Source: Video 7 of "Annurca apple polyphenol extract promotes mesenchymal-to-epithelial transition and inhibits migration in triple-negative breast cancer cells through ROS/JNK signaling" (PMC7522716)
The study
The authors use cultured human triple-negative breast cancer cell lines (MDA-MB-231 and MDA-MB-468) to test whether a polyphenol extract from Annurca apples (APE) affects cell migration, cell shape and related protein markers.

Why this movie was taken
It is one of a dose series (control, 100, 200 and 300 µM catechin equivalents, EqC) for MDA-MB-468 cells in a scratch assay. A confluent monolayer was scratched with a pipette tip, washed, and incubated with APE; this movie is the 200 µM EqC condition (identified from file order and the supplement's list; the frames carry no treatment label). Single panel, phase contrast, 5x objective, no fluorescent markers: cell sheets lie left and right of the cell-free scratch. Images were taken every 20 min at 37 °C and 5% CO2; the printed clock runs from 00:00 to 28:00 h:m over 85 frames. Scale bar 200 µm.

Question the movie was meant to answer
How do the cell sheets and the cell-free area between them behave over time in the presence of this dose of extract?

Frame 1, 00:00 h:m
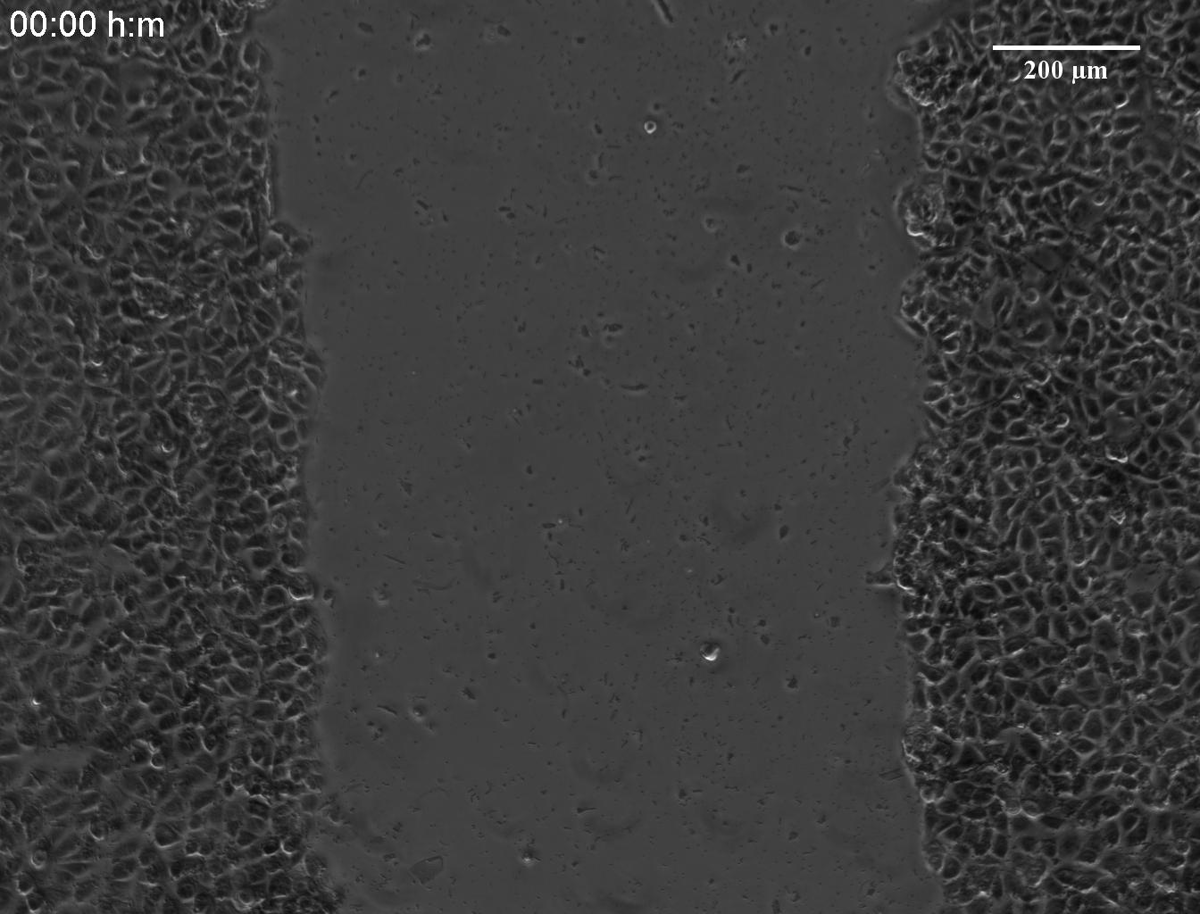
Two sheets of MDA-MB-468 cells, an epithelial-like triple-negative breast cancer line, face each other across a strip stripped bare by the pipette tip. In sheets like this, scratching frees the border cells from contact on one side. In other epithelial wounds, those cells then polarise toward the open space, push out actin-driven lamellipodia, grip the substrate through integrins and pull on followers through cell-cell junctions, while EGF receptor signalling, which this line is known to overexpress, can promote motility. Division adds cells over a day or so. The experiment asks whether 200 µM EqC of apple polyphenols alters that advance; slower closure could reflect reduced motility, fewer divisions or cell loss, which phase contrast alone only partly separates.

At time zero the cells are still in the just-wounded state. Behind both margins they are tightly packed and polygonal, with few rounded cells, so the monolayer looks confluent and largely intact. The gap is roughly 800 µm wide and holds only scattered debris and a few loose round bodies. The border cells show no broad lamellipodia yet; along one margin they are heaped into ragged clumps, probably sheet folded back by the tip. Any extract effect has to be read from what follows.

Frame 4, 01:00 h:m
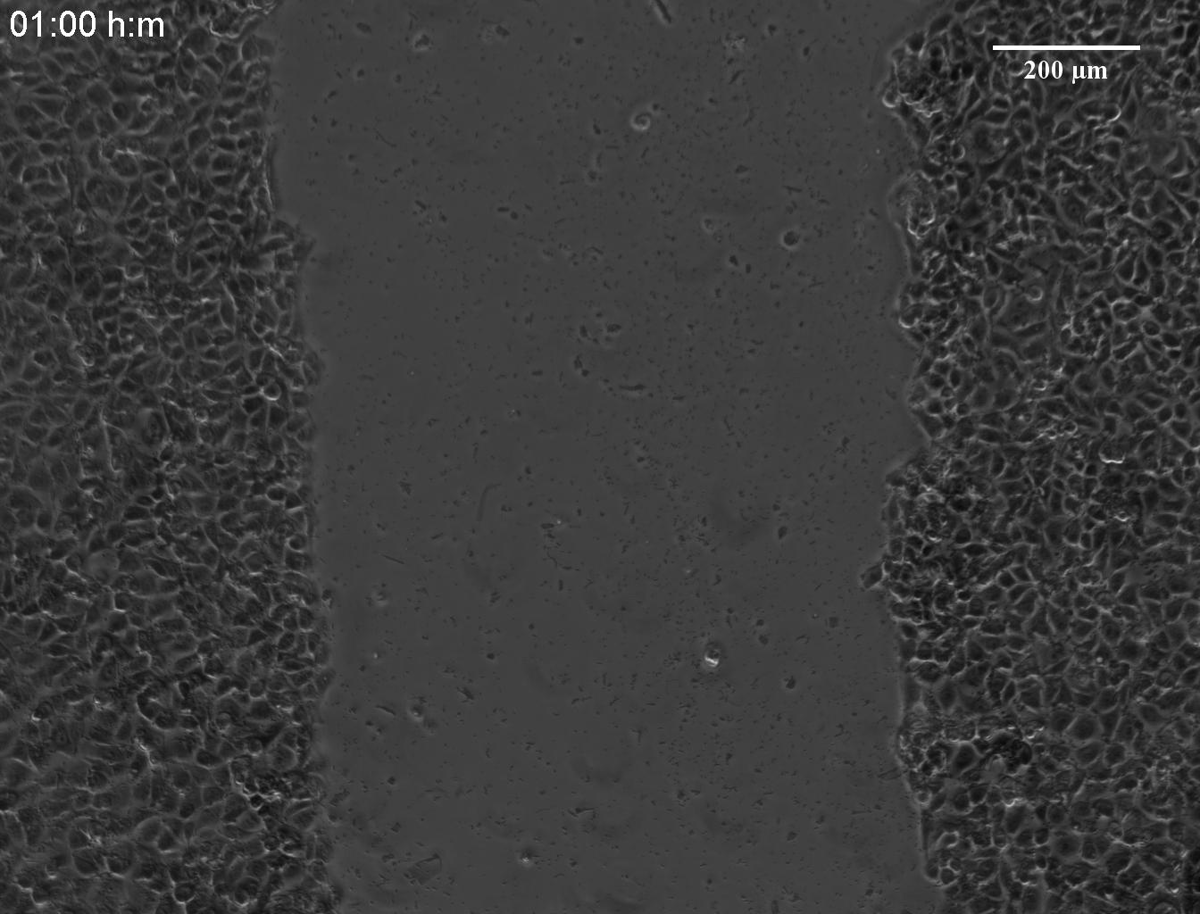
The border cells are starting to respond, and mainly along the ragged margin. There, the heaped clumps are loosening and settling outward, and stretches of the edge have moved roughly 10-20 µm into the gap, while debris on the bare substrate stays in place, so this is cell movement rather than stage drift. The opposite margin has barely shifted. Part of this early gain is probably folded or retracted sheet relaxing and re-adhering through integrins, which supports the folding suggested earlier, rather than sustained migration. Border cells show at most narrow, thin rims and no broad lamellipodia or clear leader cells.

Behind the edge, cells keep changing shape and jostling their neighbours without opening lasting holes, so the sheet is active and cohesive, with no obvious widespread rounding or detachment. One hour of this dose therefore shows no overt toxicity, but it is too early, and without the control here, to judge whether motility is slowed.

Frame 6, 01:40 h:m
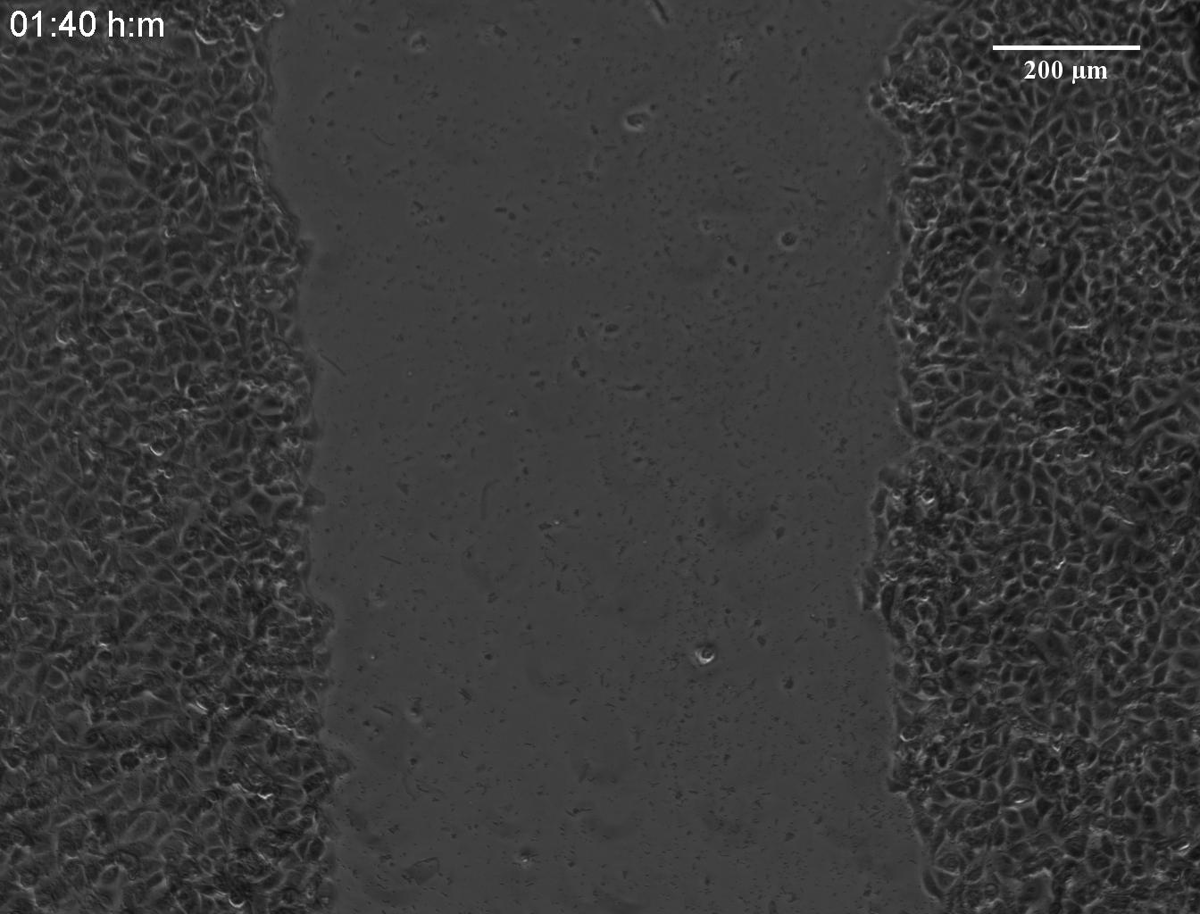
The ragged margin keeps advancing while the opposite one mostly holds still. About half of the ragged side gains roughly 10-25 µm in 40 minutes after allowing for a field shift of about 3 µm that also carries the debris. That matches or exceeds the first hour's pace, so active crawling may be contributing, although further unfolding of the heaped cells could still explain it. Cells fill the shallow recesses between the smaller clumps, so this stretch of edge straightens and moves as a joined front rather than as escaping single cells; the larger notch above the crowded lobe stays open.

Just behind this edge, the lobe still looks heaped, but cells have closed over a dark, disordered patch lower in the sheet, evidence of continued rearrangement and local repair. Across the gap, a few border cells bulge out locally, and others lie elongated along the edge, with no broad lamellipodia resolved.

Both sheets remain cohesive, without widespread rounding, so this dose has blocked neither movement nor adhesion so far.

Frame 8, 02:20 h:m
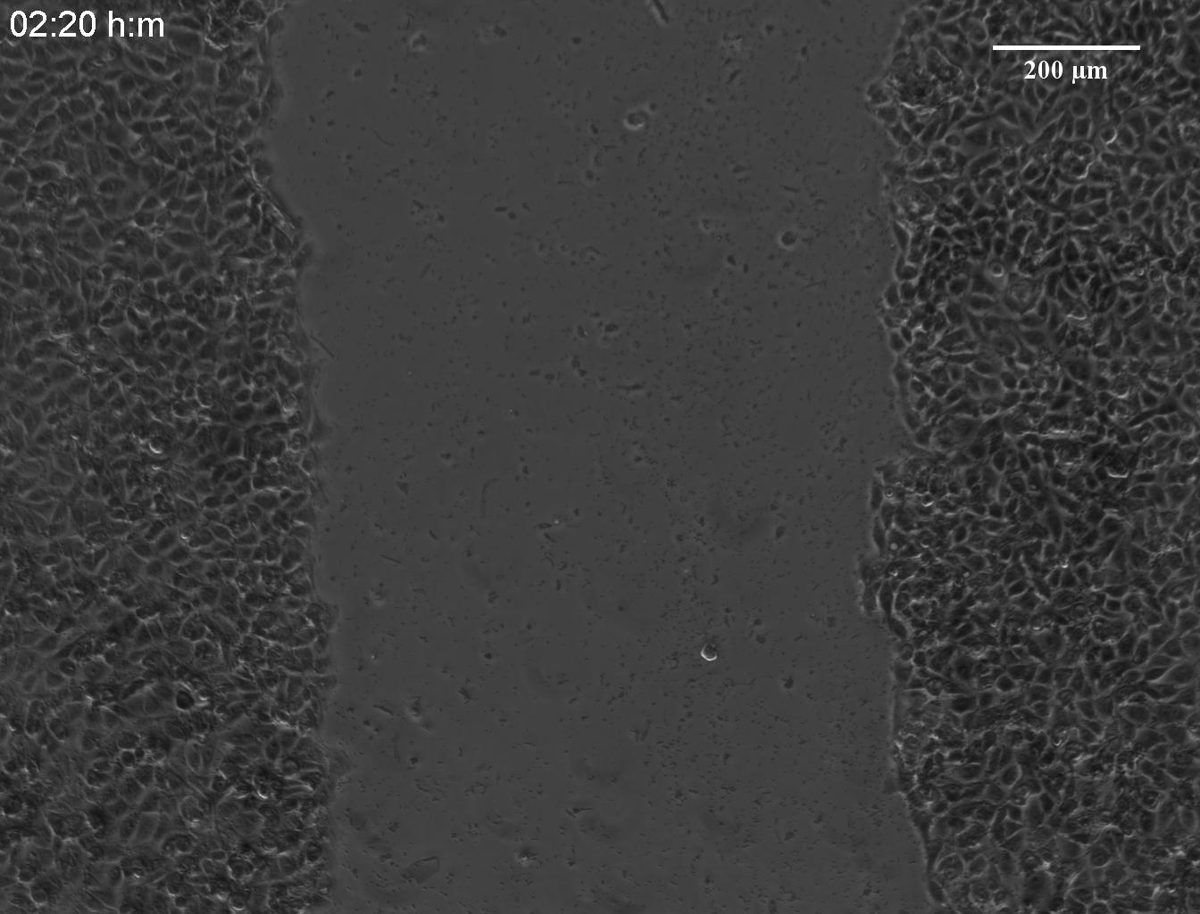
Both sheets have largely stalled at their borders and are rearranging internally rather than crawling outward. On the ragged side, the lobes gain roughly 0-10 µm in 40 minutes, close to the measurement limit at this magnification, so the pace of the previous interval was not sustained. The notch between two lobes remains open and looks slightly sharper.

The smaller clumps behind this edge are flattening, with more individual outlines where bright heaps stood, whereas the large lobe stays crowded. Together with the pause, this favours settling and re-adhesion of folded sheet as the source of much of the early gain.

The opposite margin again holds, with elongated cells lying along it, perhaps under tension parallel to the edge. Both sheets remain cohesive without widespread rounding, so the pause does not look like cell loss. In the companion untreated movie the gap had already lost about 10% by this time, against about 5% here. The slow start is therefore not simply what every sheet of this line does, but one field per condition cannot assign it to the extract.

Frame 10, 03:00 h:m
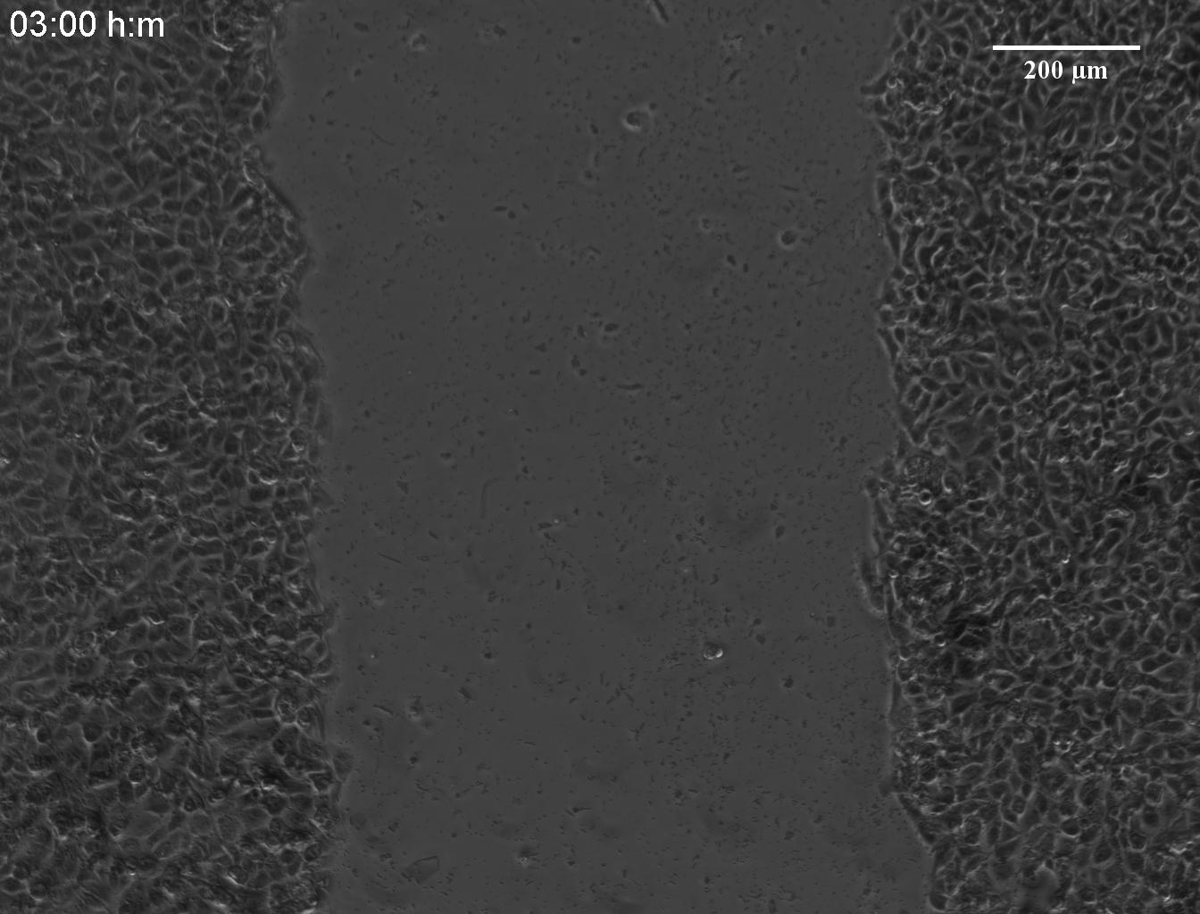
Both sheets are still mostly remodelling, but the previously quiet margin is starting to move. Two or three shallow bulges there gain roughly 10-15 µm and stay continuous with the sheet, which suggests that small groups of border cells are pushing out while joined to their neighbours, probably by short protrusions too thin to resolve here.

On the ragged side most of the edge gains under 10 µm. The notch becomes shallower as cells near its base spread, whereas the lobe below it hardly advances. Slender border cells lie along that lobe, parallel to the wound, so they are not yet clearly polarised into the gap; tension along the edge could hold them so.

The lobe remains crowded, and a dark, wavy patch appears behind it, probably cells being squeezed or buckled as the sheet shifts. Neither sheet shows widespread rounding or loss, so movement is slow but the cells remain attached.

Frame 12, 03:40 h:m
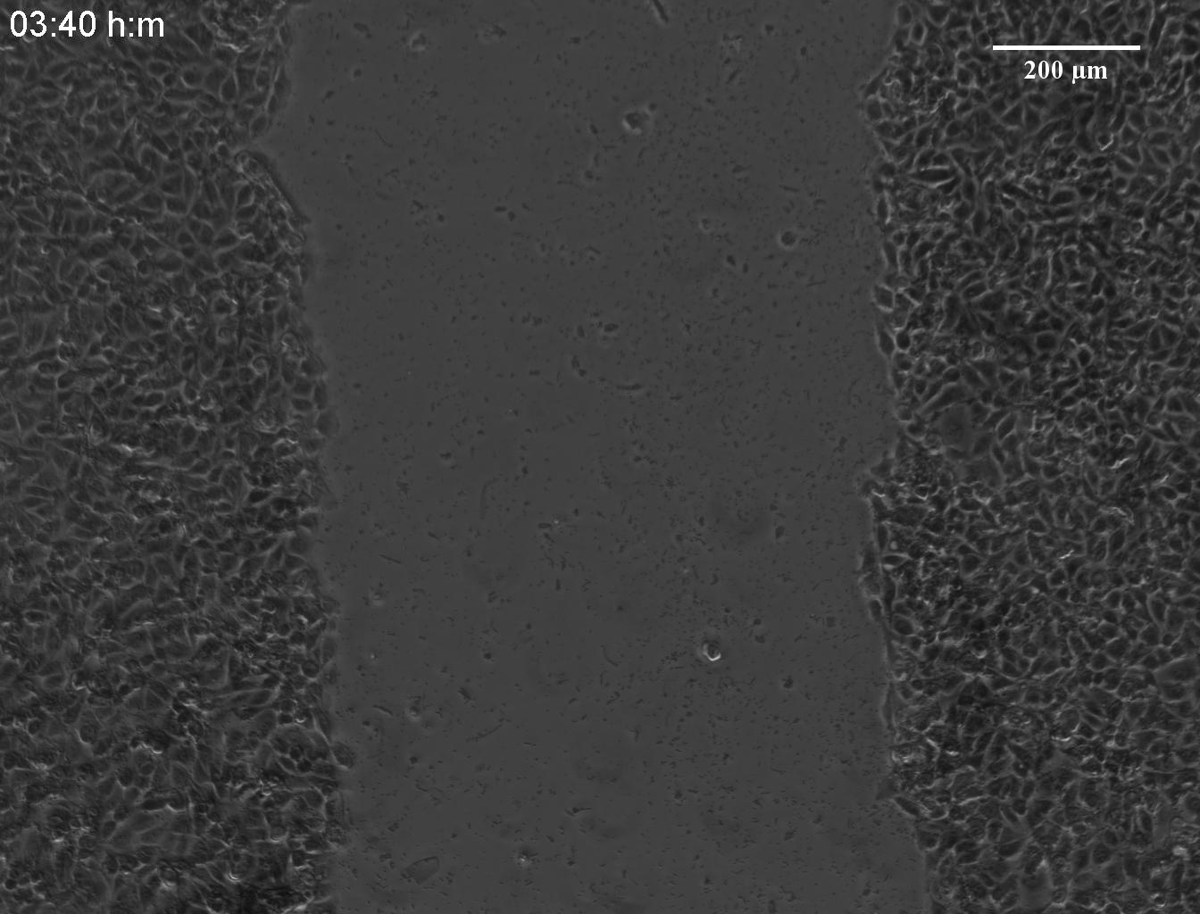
The sheets still creep forward unevenly, with tension and rearrangement shaping their borders more clearly than sustained crawling. On the quieter margin, one bulge gains roughly 10-15 µm while the recess beside it draws back by a similar or greater amount and sharpens into a notch. A smooth, taut-looking border runs from that notch. One possibility is that actomyosin contraction within joined cells pulls the edge back there as neighbours spread; without an actin or myosin marker, this remains a guess.

On the ragged side, most gains are 10 µm or less. The crowded lobe shows more separate cell outlines, and slender border cells now sit closer against it. The dark, wavy patch behind it faded within 20 minutes, leaving fainter streaks nearby, which fits transient buckling that relaxed rather than damage. A broad, flat-looking area near the notch's base may be a well-spread cell.

Adhesion and cell shape changes persist without widespread rounding, so slow advance still does not look like cell loss.

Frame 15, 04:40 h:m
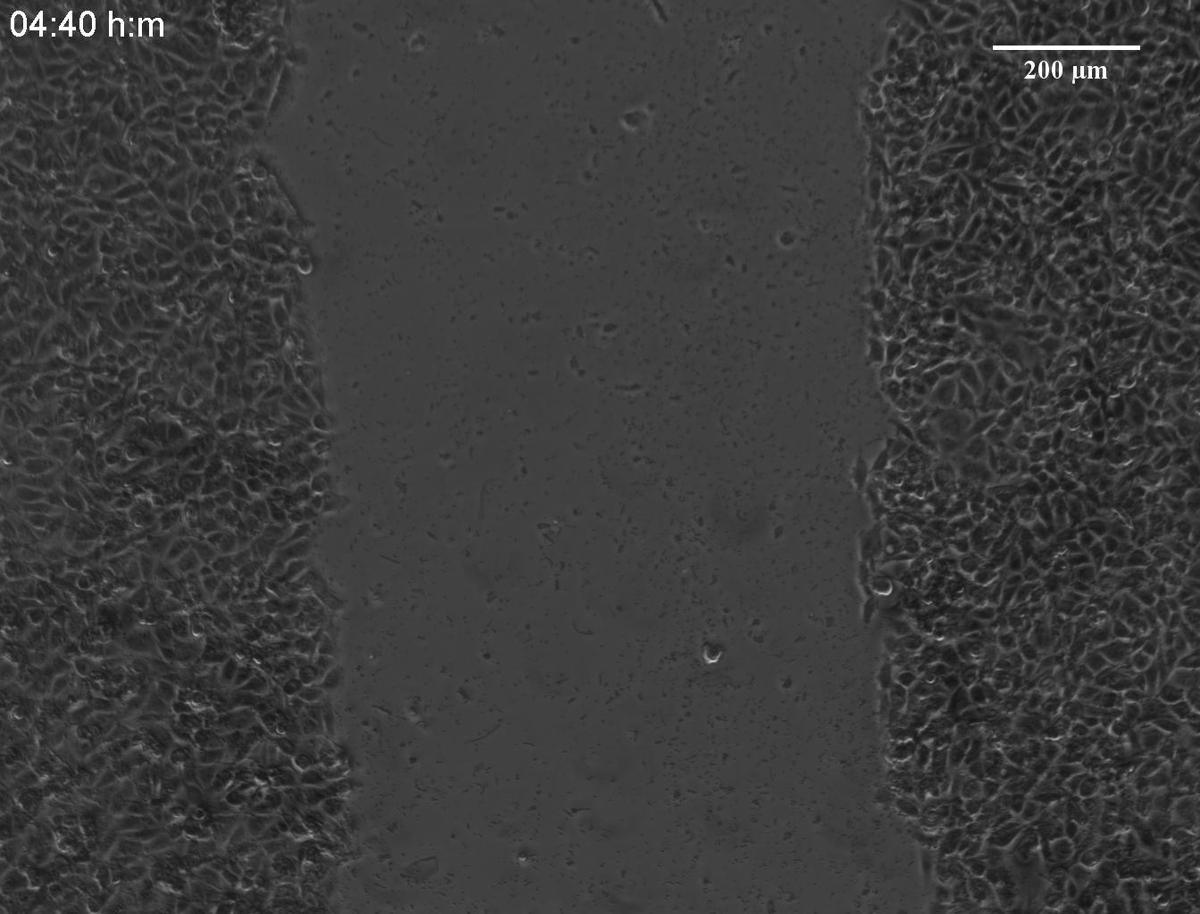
The ragged sheet resumes a modest collective advance, mostly along the stretch above its crowded lobe. Border cells there gain about 10-20 µm in the hour and form a straighter front, with no breaks behind them. That fits cells crawling or spreading while still joined, with lagging stretches catching up. The lobe itself gains 10 µm or less. At its tip, slender cells stand out more separately but still lie parallel to the wound, so they do not yet look like leaders pulling followers.

Near the notch's base, the broad, flat area persists among stretched neighbours, which supports a well-spread cell and suggests lower local density. On the opposite margin, the notch deepens no further and the taut border beside it remains; most of this edge barely advances.

A bright, rounded cell appears at each margin. These could be entering division, dying or loosening from the sheet. Two isolated cells do not indicate widespread toxicity.

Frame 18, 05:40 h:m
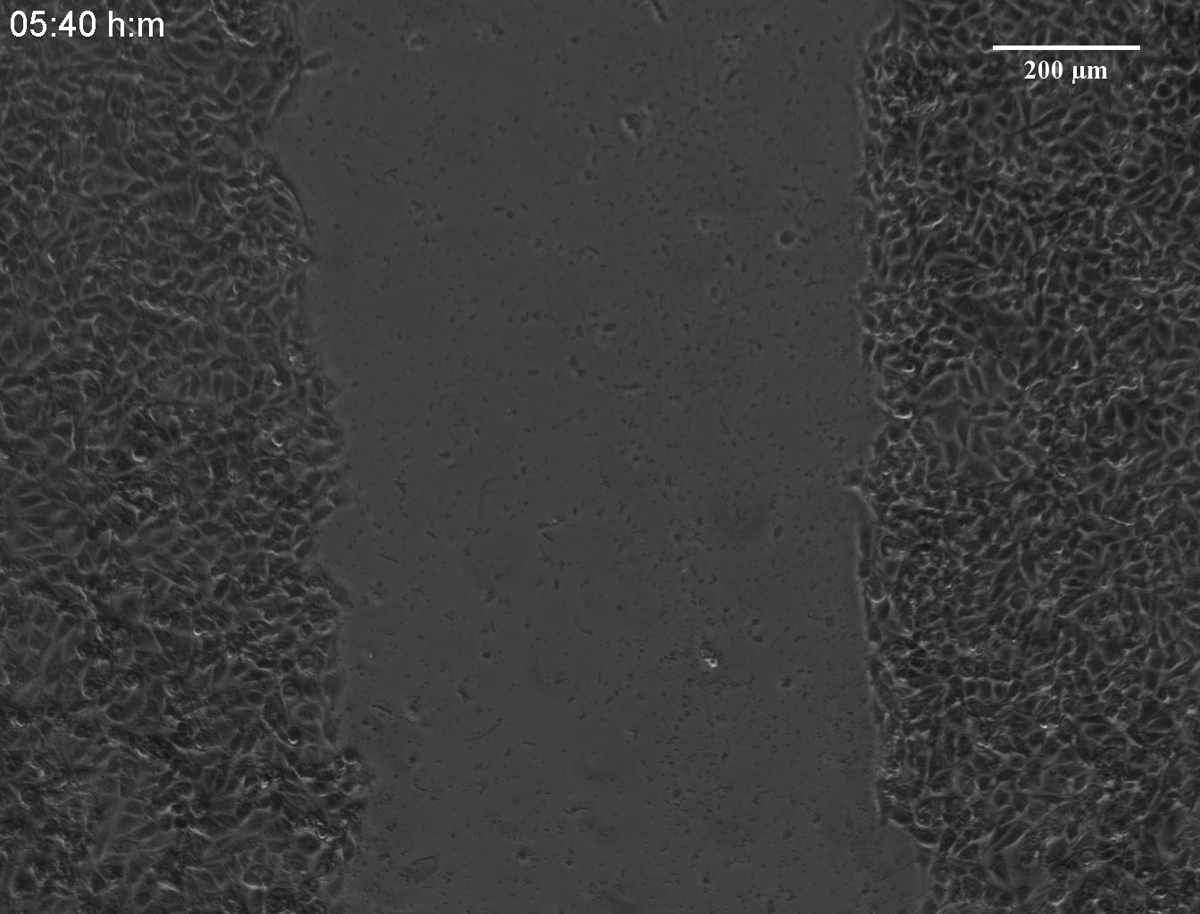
Both sheets are now advancing slowly as joined fronts. On the quieter margin, several bulges gain roughly 10-20 µm in the hour, more than this side usually managed before, while a recess between two of them persists. Above the older notch, one or two cells poke about 25-30 µm beyond their neighbours but remain attached, a possible early leader. The taut border beside that notch now bows outward, as if cells behind it are pushing or spreading against edge tension.

On the ragged side, gains are mostly 5-15 µm. Cells on either side of the notch come together, making it shallower. Smaller outlines crowd the flat area behind it, which suggests neighbours are moving in, although some broad cells remain. Along the lobe, slender cells now form a smoother, continuous rim parallel to the wound, consistent with contractile tension but not proof of it.

The two bright, rounded cells I noted are no longer distinct, without visible holes or spreading loss; whether they divided, flattened or detached is unclear.

